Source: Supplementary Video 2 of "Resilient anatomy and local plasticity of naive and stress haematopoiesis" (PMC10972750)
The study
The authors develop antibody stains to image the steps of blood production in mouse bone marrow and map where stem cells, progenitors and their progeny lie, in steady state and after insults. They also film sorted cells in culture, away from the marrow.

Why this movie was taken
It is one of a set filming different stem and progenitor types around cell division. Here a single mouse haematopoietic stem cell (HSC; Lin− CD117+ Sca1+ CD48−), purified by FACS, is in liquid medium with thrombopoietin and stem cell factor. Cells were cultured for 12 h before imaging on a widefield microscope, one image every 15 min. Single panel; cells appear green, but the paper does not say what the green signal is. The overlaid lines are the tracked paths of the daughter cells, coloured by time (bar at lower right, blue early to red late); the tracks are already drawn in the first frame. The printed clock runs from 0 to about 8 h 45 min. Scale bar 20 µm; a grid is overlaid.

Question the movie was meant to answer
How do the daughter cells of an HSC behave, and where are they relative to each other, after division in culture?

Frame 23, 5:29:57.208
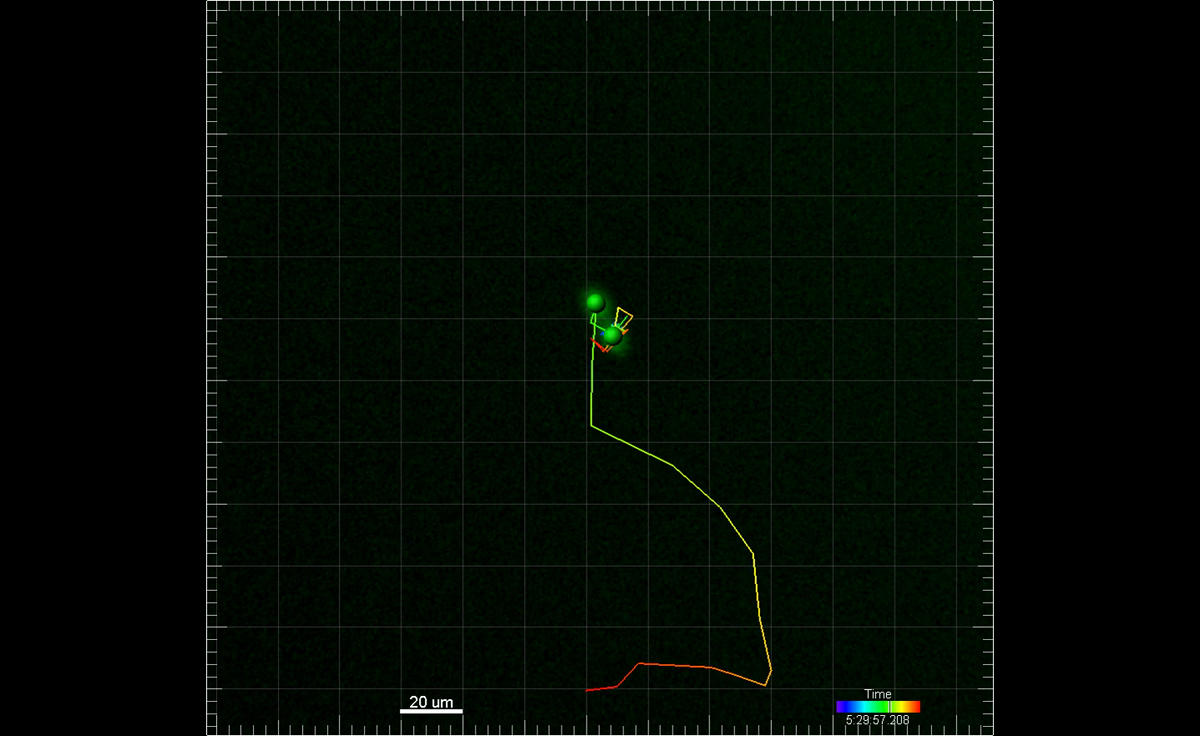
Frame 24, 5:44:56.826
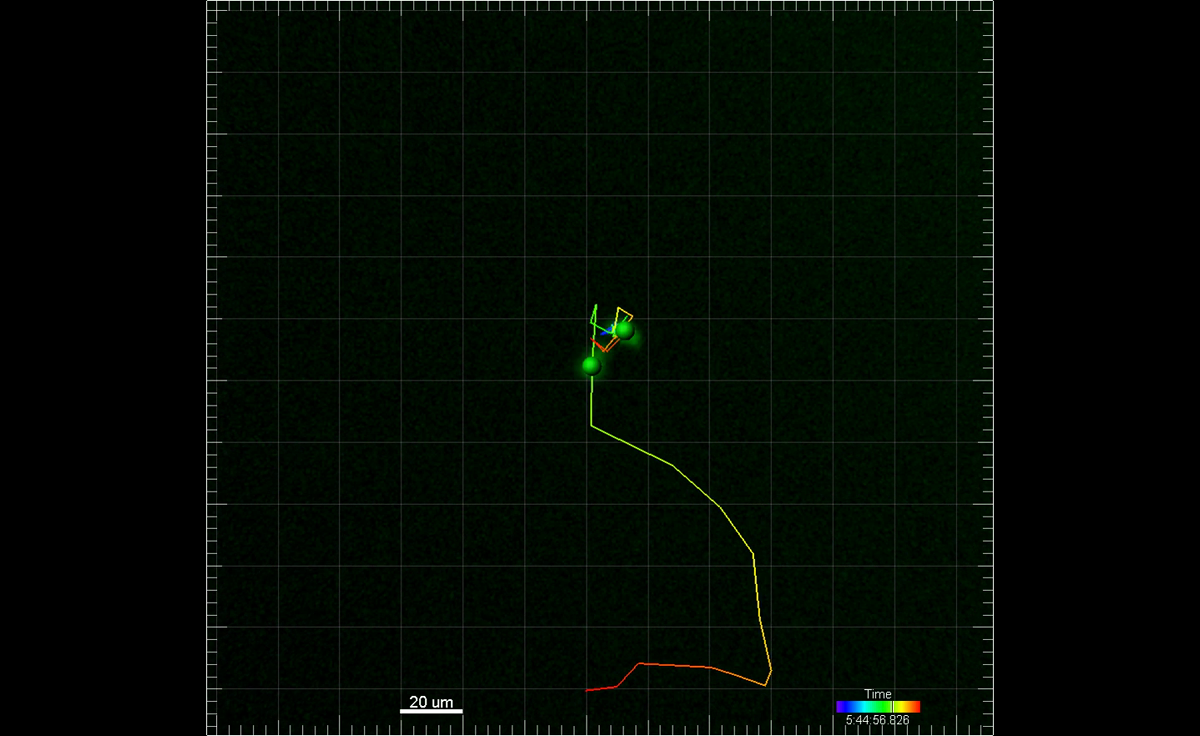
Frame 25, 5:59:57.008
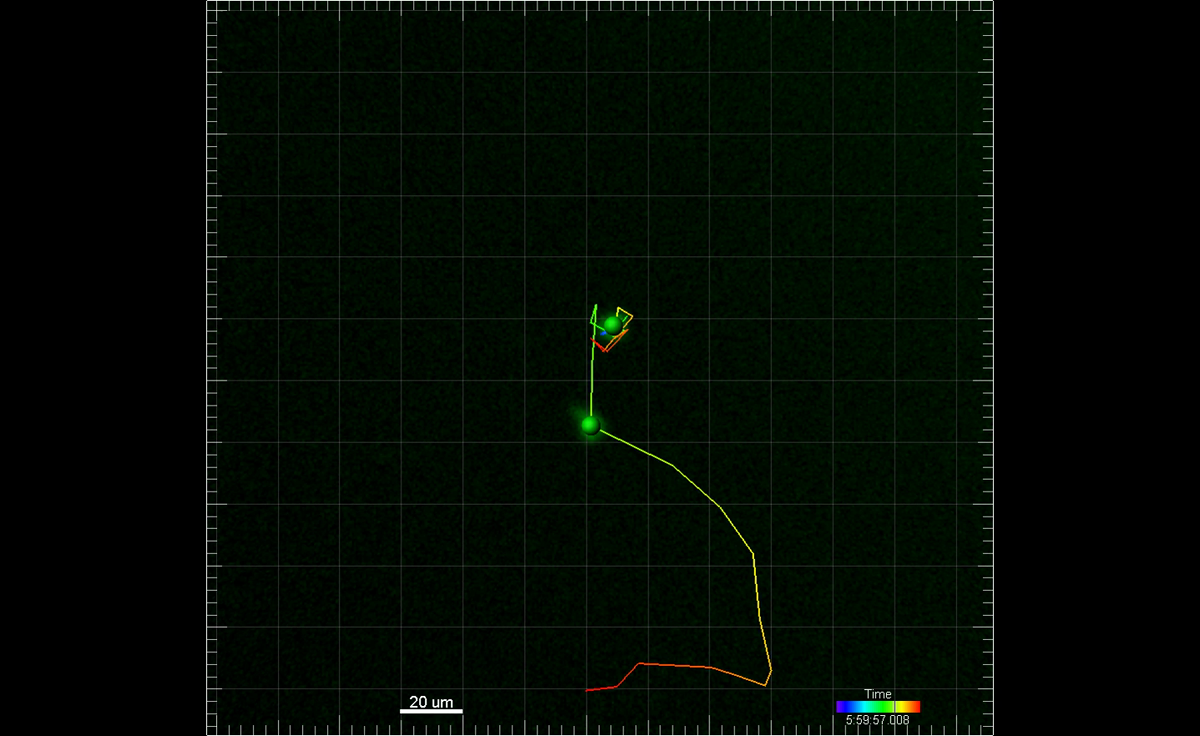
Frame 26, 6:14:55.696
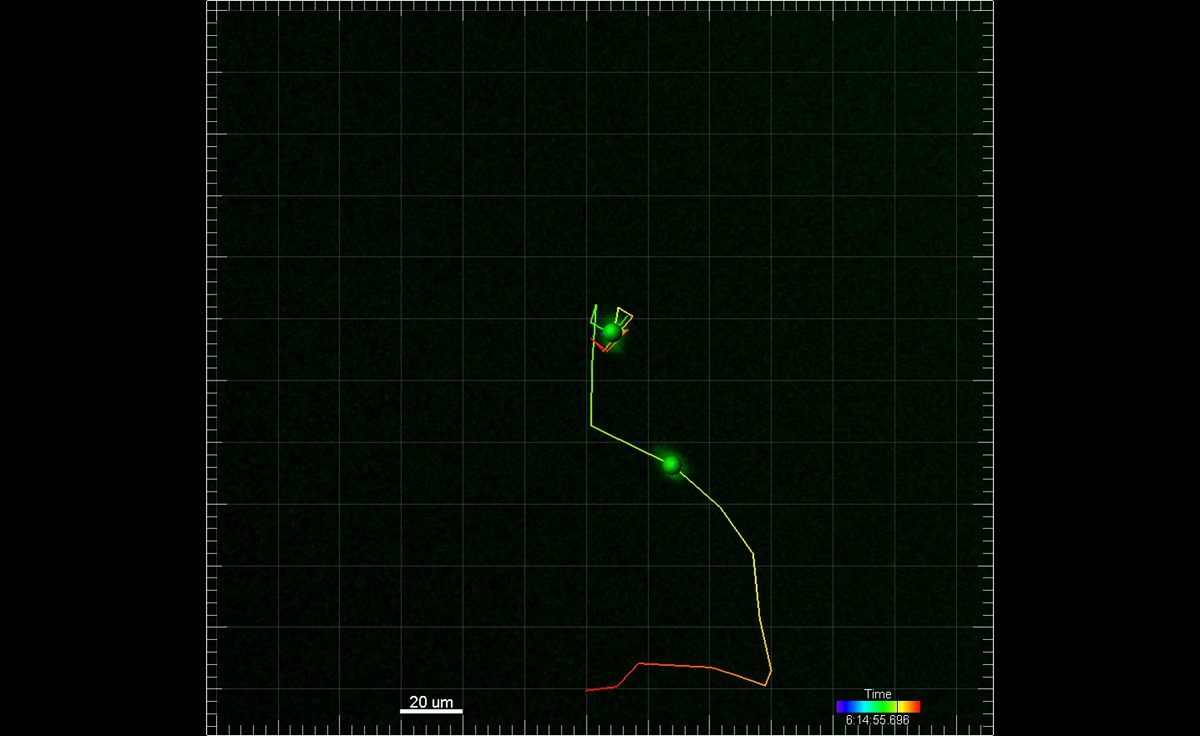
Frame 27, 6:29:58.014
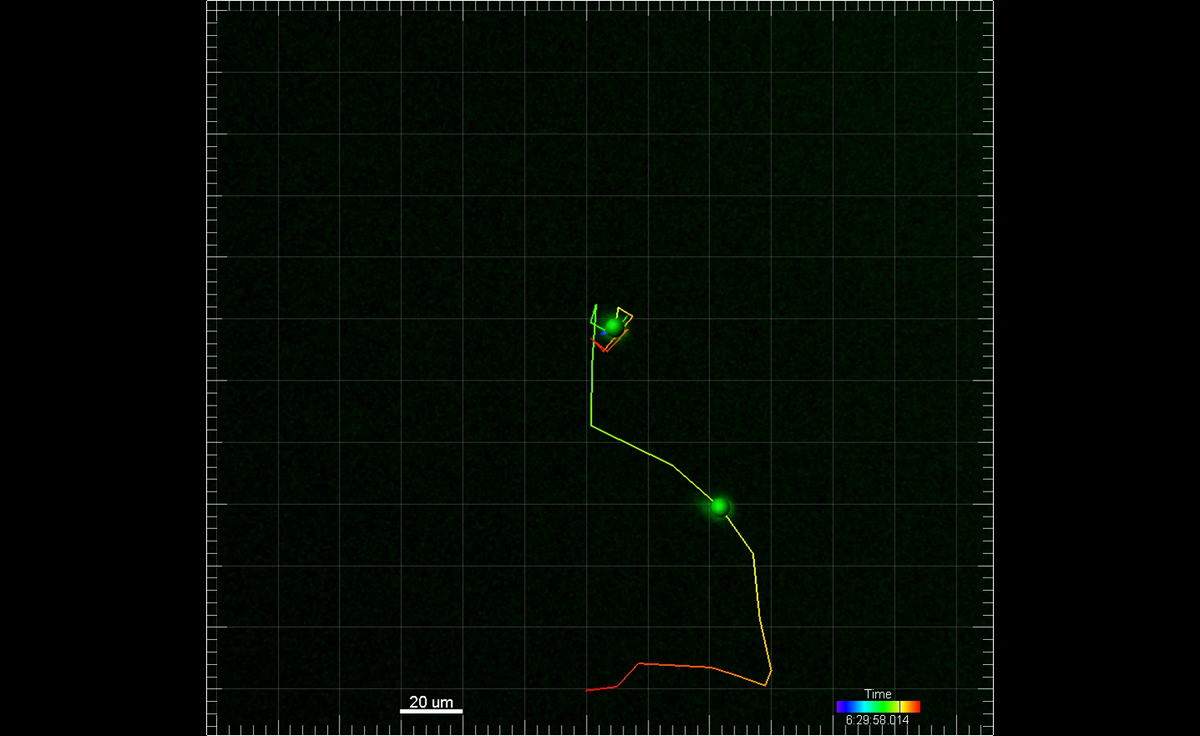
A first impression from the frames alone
Separation has two phases: a slow period near contact, then steady parting to about 124 µm. Seen: the gap widens only from about 8 to 12 µm in the first 30 min after the sisters appear, reaches 16 µm at 5:45, then grows by about 14-23 µm per image to about 124 µm at 7:15. Established: a midbody bridge can hold sister cells for tens of minutes or longer before abscission. Inference: release of a bridge or of sister adhesion between 5:30 and 6:00 could set the onset of dispersal; alternatively the cells simply need time to rebuild a motile front after mitosis. Dispersal without any niche cue suggests that HSC daughters need not remain as a local cluster, unlike the granulocyte-progenitor pair noted from a companion movie.

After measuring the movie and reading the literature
Stem-cell sisters pause together, then one leaves
In the one filmed division of a blood stem cell, the two daughters stayed close for about 45 minutes, and then one moved away to about 120 micrometres while the other stayed near the birthplace for the next hour and a half.

A single mouse blood stem cell sits almost still for five hours, divides, and its daughters part. The first reader saw two phases in this parting. In the one stem-cell division filmed (1 of 1) the pixels agree. Sister distance goes 7.9, 8.8, 11.8, 15.5 µm over 45 min, then rises by 14-23 µm per 15 min to 121 µm. A broken line with its break near 47 min fits best, and survives 2 µm of added position error (39-52 min). The first three increments are the three smallest of nine (p = 0.012).

The cause is untested. No abscission marker, adhesion block, faster film, dead cell or bead control is available, so bridge release, adhesion release and slow recovery of a motile front cannot be told apart. Green signal joins the pair until 5:30 and not at 5:45, but loss of contact precedes parting under every model.

Two results narrow the finding. First, it is one-sided, but only for a time. From 5:30 to 7:15 one daughter moves 20.6 µm per interval and the other 3.5; afterwards they average 11.2 and 8.0 and the gap stops growing. Because the sister stays put during the parting, stage drift and uniform flow do not explain it. The exact start of the leaver's run is uncertain, since the two identities cannot be told apart at 5:30-5:45.

Second, the lag does not clearly repeat. The multipotent-progenitor pair starts slowly, but a broken line is no better than a curve (BIC 33.3 against 33.8) and the order test gives p = 0.27. The MDP pair gains 15 µm in its first interval. The granulocyte-progenitor pair never parts, at 6.7-11.9 µm in all 27 frames where both cells resolve. In the multipotent movie both daughters and an unrelated cell drift the same way, so flow may contribute there. MDP sisters do disperse later, to 55 µm by about four hours, so "committed cells stay" holds for the paper's two-hour window rather than for good. The media also differ.

The paper already reports and plots the parting: in 30 stem-cell pairs the median is about 14 µm at 1 h and 52 µm at 2 h, and Supplementary Fig. 3 shows what appears to be this cell, side by side at 0.5 h and apart by 1.5 h. Extended Data Fig. 4e and Fig. 2 give only in vivo snapshots. What remains beyond the paper is the 15-min shape of one pair. The searches found no study timing this onset in blood stem cells, within openly licensed papers. The observation is real, mostly reported, and unexplained.

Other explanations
Triggers within the best explanation, not separable here: 
1. Bridge release (abscission), about 0.25. For: joined signal to 5:30, none at 5:45; 65 min is quoted for control HeLa abscission. Against: no marker; loss of contact precedes parting under every model.
2. Release of sister adhesion, about 0.25. For: GP pair never parts; in one MDP dish one second-generation pair stays at 9-14 µm while its cousin pair reaches 131 µm. Against: no adhesion data; the MDP first-generation pair shows no lag.
3. Time to rebuild a motile front, about 0.35. Against: no front visible; the MDP pair is 23 µm apart after 15 min.
Other rivals:
4. Passive flow carrying a loose cell past a stuck one, about 0.1 for this movie. Serious in the MPP movie: both daughters (31-48 µm per interval) and an unrelated cell (16-36 in 4 of 5 intervals) go left together; Supplementary Fig. 3 shows a CFU-E pair travelling about 100 µm together.
5. Chance run of slow steps in one persistent walker pair, about 0.15: p = 0.012 in a single selected pair, not repeated in 2 other parting pairs.
6. Track swap: distance does not depend on identity; only the leaver's start time does.

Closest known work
Nearest: PMC10972750 (source, opened): same cell type, apparently this cell, sister distance at 1 and 2 h for 30 pairs. Left as new: only the 15-min resolved shape and one-mover pattern of one pair.
PMC9730121 (opened, passages): adherent-cell daughters pull apart and abscise about an hour after furrowing; not blood cells.
PMC9519589 (opened, passages): human MEP time-lapse; motility depends on cell state, erythroid progenitors stay in tight colonies; no onset of sister parting in passages read.
PMC5478633 (opened, passages): single HSC in mouse skull, first division outcome at 48 h, within 100 µm; no post-mitotic kinetics.
PMC7663432 (opened, passages): paired HSC daughters compared for expression, not movement.
PMC5702049 (abstract only): gut organoid sisters stay neighbours (70%) or separate (30%).

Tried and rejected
Stage drift or uniform flow in this movie (rejected). Single-phase line or quadratic for the HSC pair (worse BIC). My earlier claim that the MPP pair clearly repeats the lag: withdrawn. Glow asymmetry as proof of a trailing tail: inconsistent. Bridge in frame 24: none above noise, weak negative. Automatic CFU-E pair tracking: pairs merge, not used. Not runnable: abscission marker, adhesion block, faster frames, beads.

